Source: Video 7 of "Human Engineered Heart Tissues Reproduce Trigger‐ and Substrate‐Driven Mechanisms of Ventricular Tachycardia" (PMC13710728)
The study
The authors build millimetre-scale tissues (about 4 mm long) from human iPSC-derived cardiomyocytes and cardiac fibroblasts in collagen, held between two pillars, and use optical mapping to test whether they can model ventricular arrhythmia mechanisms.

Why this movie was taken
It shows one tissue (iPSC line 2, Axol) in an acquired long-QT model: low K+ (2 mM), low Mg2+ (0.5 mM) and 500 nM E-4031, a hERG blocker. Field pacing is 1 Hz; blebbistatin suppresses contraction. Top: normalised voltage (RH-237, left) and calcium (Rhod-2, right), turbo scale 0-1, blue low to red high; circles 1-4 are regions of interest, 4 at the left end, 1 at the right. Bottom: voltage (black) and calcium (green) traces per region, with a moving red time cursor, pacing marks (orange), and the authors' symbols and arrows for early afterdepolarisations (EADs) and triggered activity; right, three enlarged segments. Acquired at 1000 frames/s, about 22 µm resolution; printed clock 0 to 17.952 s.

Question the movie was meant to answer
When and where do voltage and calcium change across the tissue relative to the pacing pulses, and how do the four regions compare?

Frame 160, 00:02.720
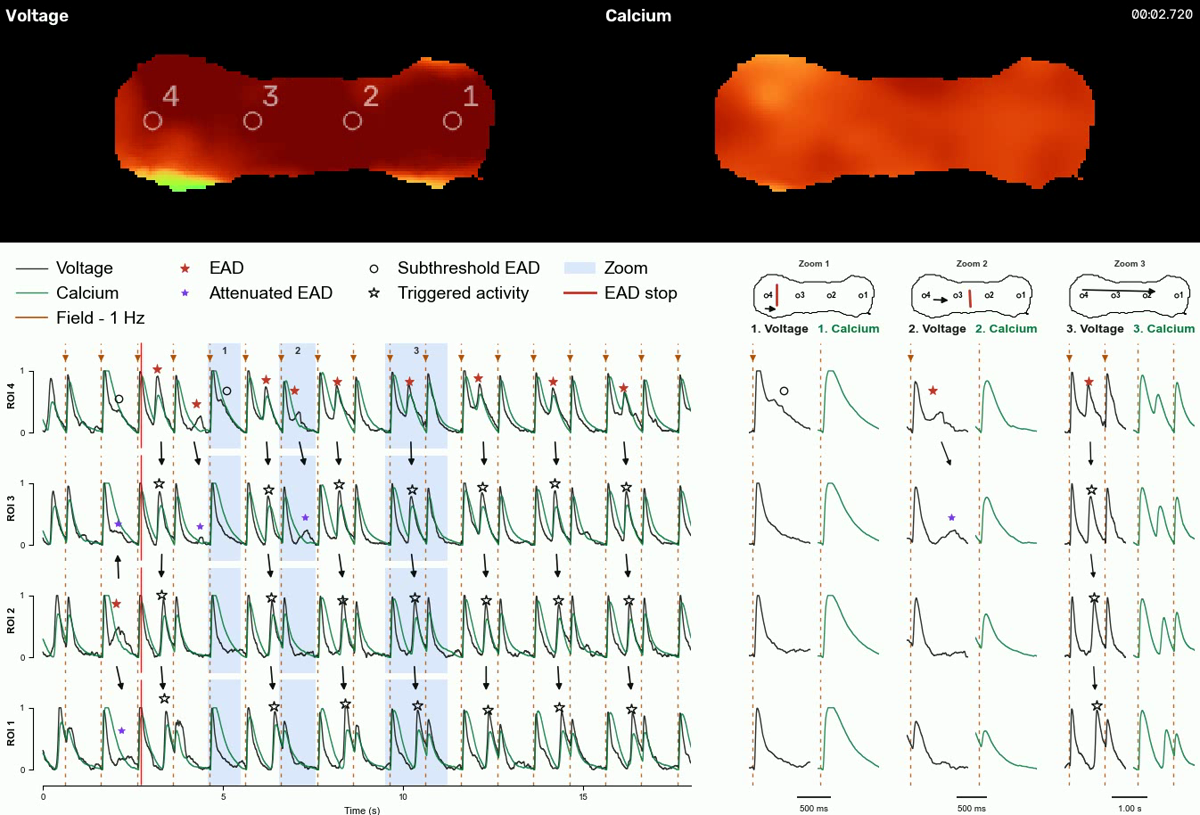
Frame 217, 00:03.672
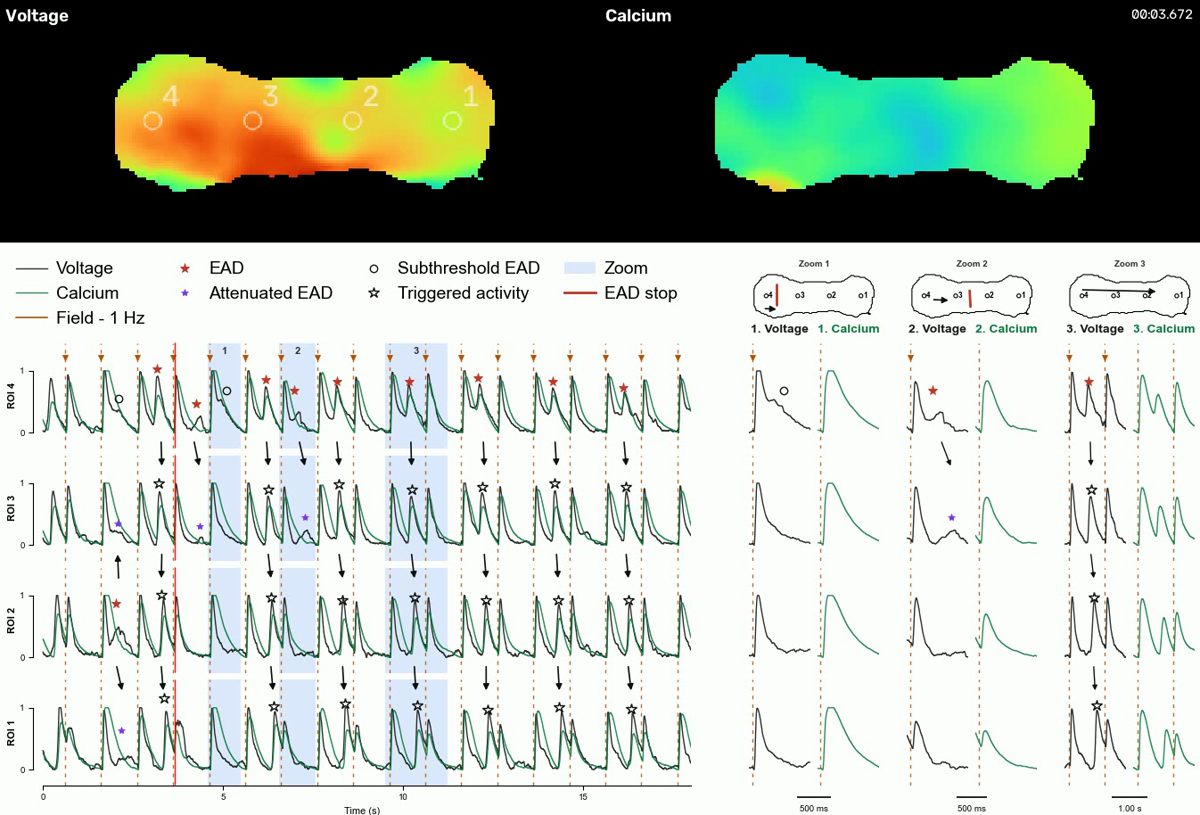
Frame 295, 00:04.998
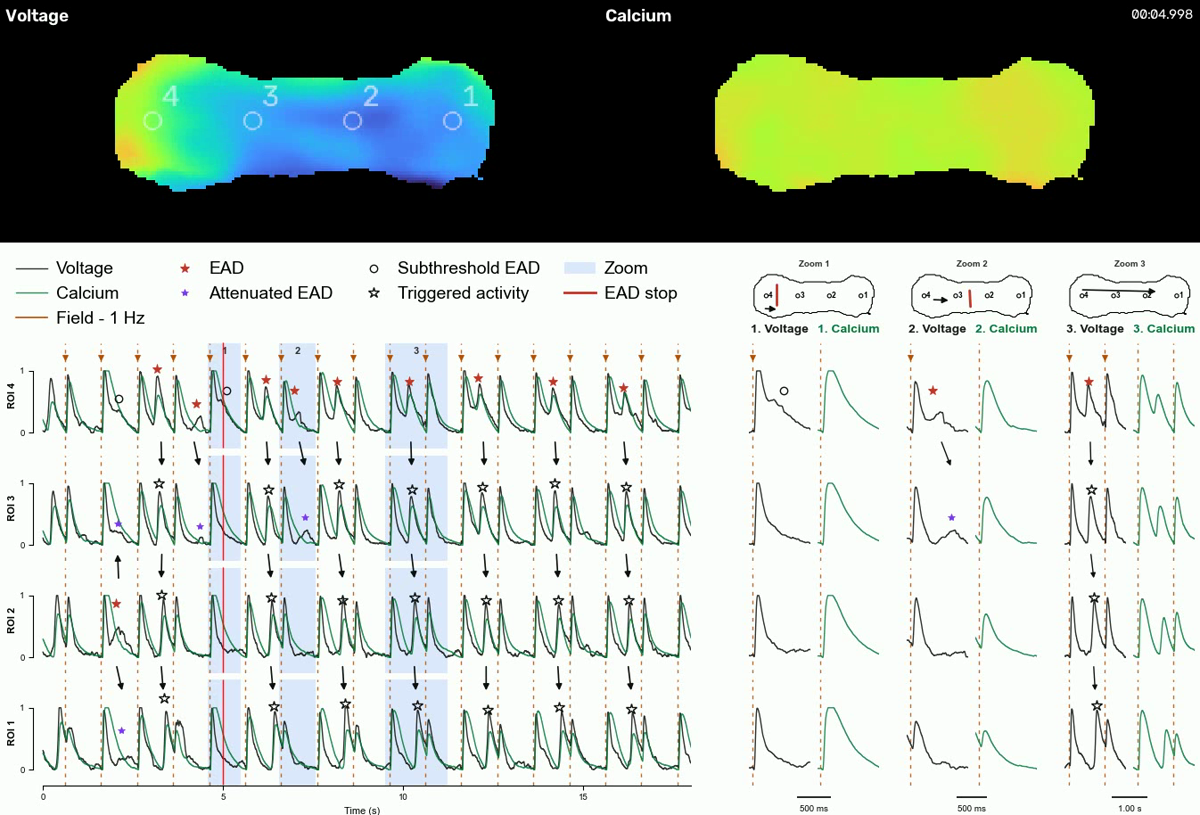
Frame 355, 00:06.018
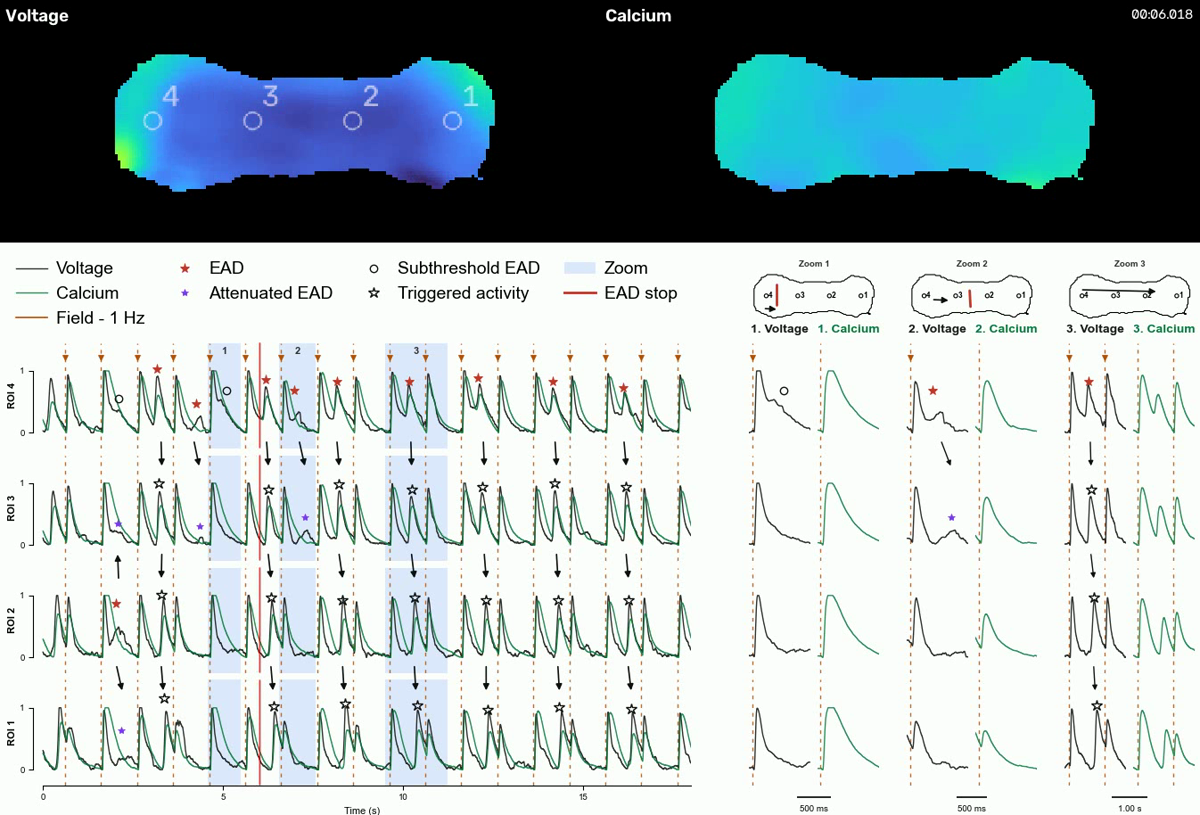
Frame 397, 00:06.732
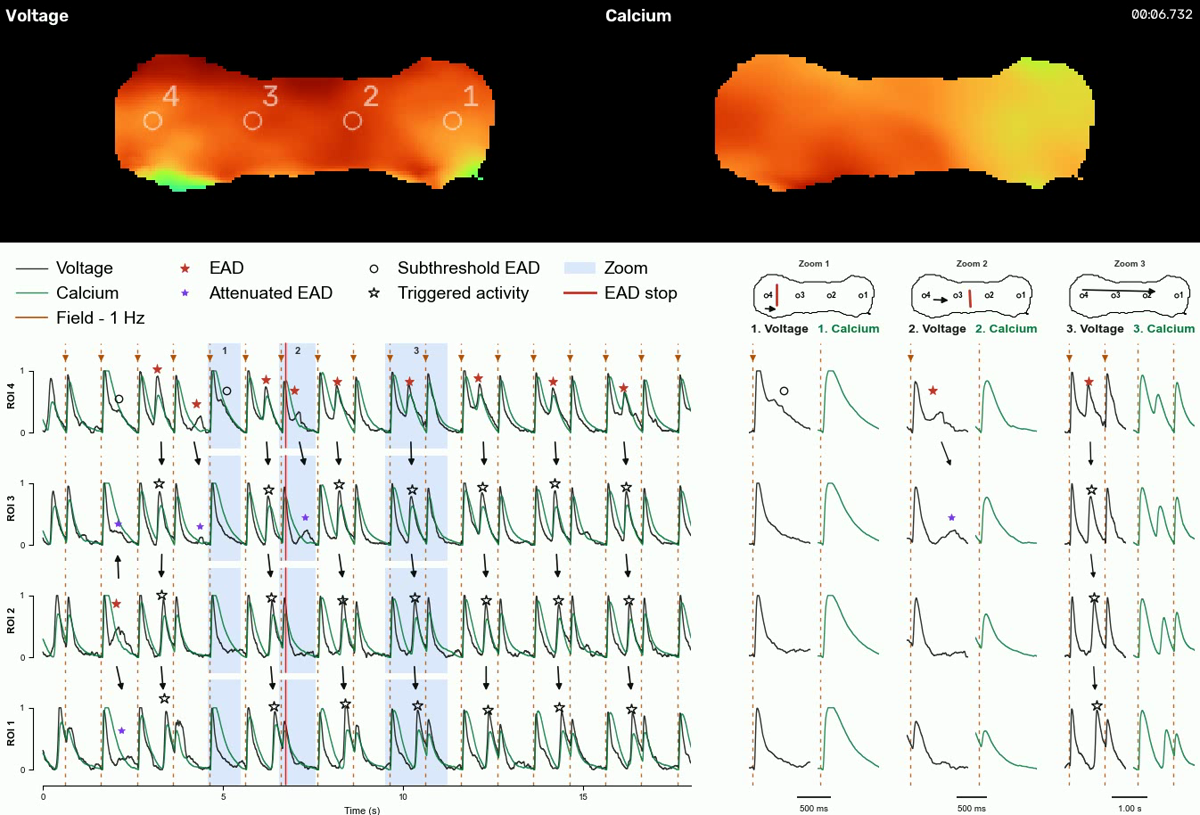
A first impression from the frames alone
The edge focus is larger than the paced action potential at the same place. Seen: just after several pulses, while the rest of the tissue is near maximal, this edge is only mid-range (2.720, 7.684, 9.690, 9.724 and 11.764 s), yet the same edge reaches the top of the scale between pulses at 4.080 s. Earlier notes read the dim edge as late activation or early repolarisation. Inference: if each pixel is scaled over the whole recording, the focus has set the maximum and the paced beat is the smaller signal. Established: an EAD takes off from an incompletely repolarised membrane and does not normally exceed the full upstroke by a wide margin. The excess would therefore need a non-voltage contribution, or a paced upstroke that is unusually weak at this edge.

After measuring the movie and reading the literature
Edge "focus" looks like an optical artefact
In one engineered heart tissue, a voltage spot at the edge that twice outshone the paced beat appeared together with a sudden drop in the calcium signal at the same pixels, which fits a brief loss of light or tissue movement better than extra electrical activity, although the raw light signals needed to prove it are not available.

What cannot be tested comes first: raw fluorescence, tissue motion and the paper's signal polarity are unavailable, so the cause below is inferred. Everything concerns one recording of one tissue.

The first reader noticed that the edge below region 4 is only mid-scale after pacing yet reaches the top of the scale between pulses. The pixels agree. All 15 paced beats measured peak at 0.50-0.67 there, against about 0.9 nearby. The patch reaches 0.98 or more only in the two named events, from 4.08 and from 10.61 s. The excess is present 18 display pixels inside the mask and gone by 24.

The scaling guess is right. Each pixel is stretched between its own 1st and 99th percentiles, so two brief events can shrink every paced beat. "Larger than the action potential" is true of the scaled optical signal; it says nothing yet about membrane voltage.

Calcium separates the readings. In 2 of 2 foci it collapses as voltage rises. In 13 of 13 paced upstrokes and 7 of 7 triggered waves it rises at the same patch. In the 4.0 s event it reaches 1% of its earlier value when comparison beats hold 51-57%, and no rise follows; in the 10.6 s event a paced beat follows too soon to tell. Later downward voltage steps mirror upward calcium steps. With RH237 inverted and Rhod-2 upright, as in KairoSight, a common loss of light would look like this.

Several measurements speak for caution. The patch spreads gradually inward. Weaker strong-threshold clusters occur elsewhere (1.94-1.97, 3.74 s) and earlier in the same head (6.80 s). Ordinary beats also show negative residual correlations. Two other long-QT movies contain loose opposite-sign pixels, mostly wavefronts, with two S6 frames unexplained. Strong events were absent in 3 of 3 other movies. A small true depolarisation under the artefact is not excluded.

One consequence deserves checking. Fig. 5 labels the tail of the 4.1 s event, and another at 7.0 s, as EADs attenuating into region 3, and the text says every EAD had prolonged or humped calcium. At 4 of 4 marks of these two events calcium lies below all comparison beats; at 3 of 3 marks of the 2.0 s event it does not. The fully propagating events are not in doubt.

Verdict: observation confirmed, cause probably optical.

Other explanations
1. True EAD or ectopic focus larger than the upstroke, about 6% as the full cause. For: inward spread, decay with distance, long-QT conditions. Against: calcium falls; 7 of 7 triggered waves raise it at the same pixels; PMC4395163 links EADs with secondary calcium rise.
2. Real small depolarisation plus optical artefact, about 15%. For: delayed humps at ROI4 and ROI3. Against: calcium there is below all five comparison beats at 4 of 4 marks of the 4.3 and 7.0 s events. Not excluded; cannot be separated without raw signals.
3. Dye crosstalk, about 4%. Against: a leak of dCa/dV about -0.6 should cut calcium on paced upstrokes; it rose in 13 of 13, though 34 ms sampling could hide a dip lasting only the few milliseconds before calcium rises. Paced calcium peak at the focus 0.82 vs 0.88 at ROI4. PMC6876868 reports minimal crosstalk in another set-up.
4. Unusually weak paced upstroke at this edge: not testable without raw dF/F. Paced calcium is near normal there. Late activation or early repolarisation is not needed: once two events set the scale, low peaks in 15 of 15 beats follow.
5. Filter ringing may deepen the 10.6 s calcium minimum (ROI4 also reaches 0.00 at 10.64 s); it cannot explain 4.08 s, as the next pulse is at about 4.66 s.
6. Boundary pixels or noise: rejected by the inward profile.

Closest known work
Nearest: PMC10952556 (opened), review of optical mapping of contracting hearts. Same: local motion with uneven dye or light distorts optical action potentials; artefacts common to two channels cancel in a ratio. Differs: contracting hearts, no case of an edge patch with opposite calcium read as an EAD. What is left as new is only this particular case.
PMC8586513, KairoSight (opened): same dyes, voltage inverted, calcium upright; basis of the sign argument. Software paper.
PMC6876868 (opened): RH237/Rhod2, minimal crosstalk; rat and pig hearts.
PMC8874316 (opened): crosstalk in dual mapping, other voltage dye.
PMC4395163 (opened): E-4031 in low K+/Mg2+ rabbit hearts; secondary calcium rise accompanies EADs, opposite to this case.
PMC13370694 (not opened, abstract opening only): ratiometry plus motion tracking.

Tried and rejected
- Boundary pixels: rejected by inward profile.
- Beat-by-beat scaling: rejected by the supplement and saturated frames.
- Crosstalk: 13 of 13 paced upstrokes against, with the 34 ms sampling limit.
- Spatial correlation as a stand-alone test: dropped; left-out ordinary beats also give -0.2 to -0.8. Weight rests on size: focus calcium residual -0.53 vs at most -0.09 in left-out beats.
- Extending the artefact to all three attenuated-EAD events of Fig. 5: not supported; the 2.0 s marks are within the calcium range, although the edge below them shows a strong opposite-sign change at 1.94-1.97 s.
- Loose opposite-sign count: flags ordinary wavefronts and repolarisation; kept only as a caution.

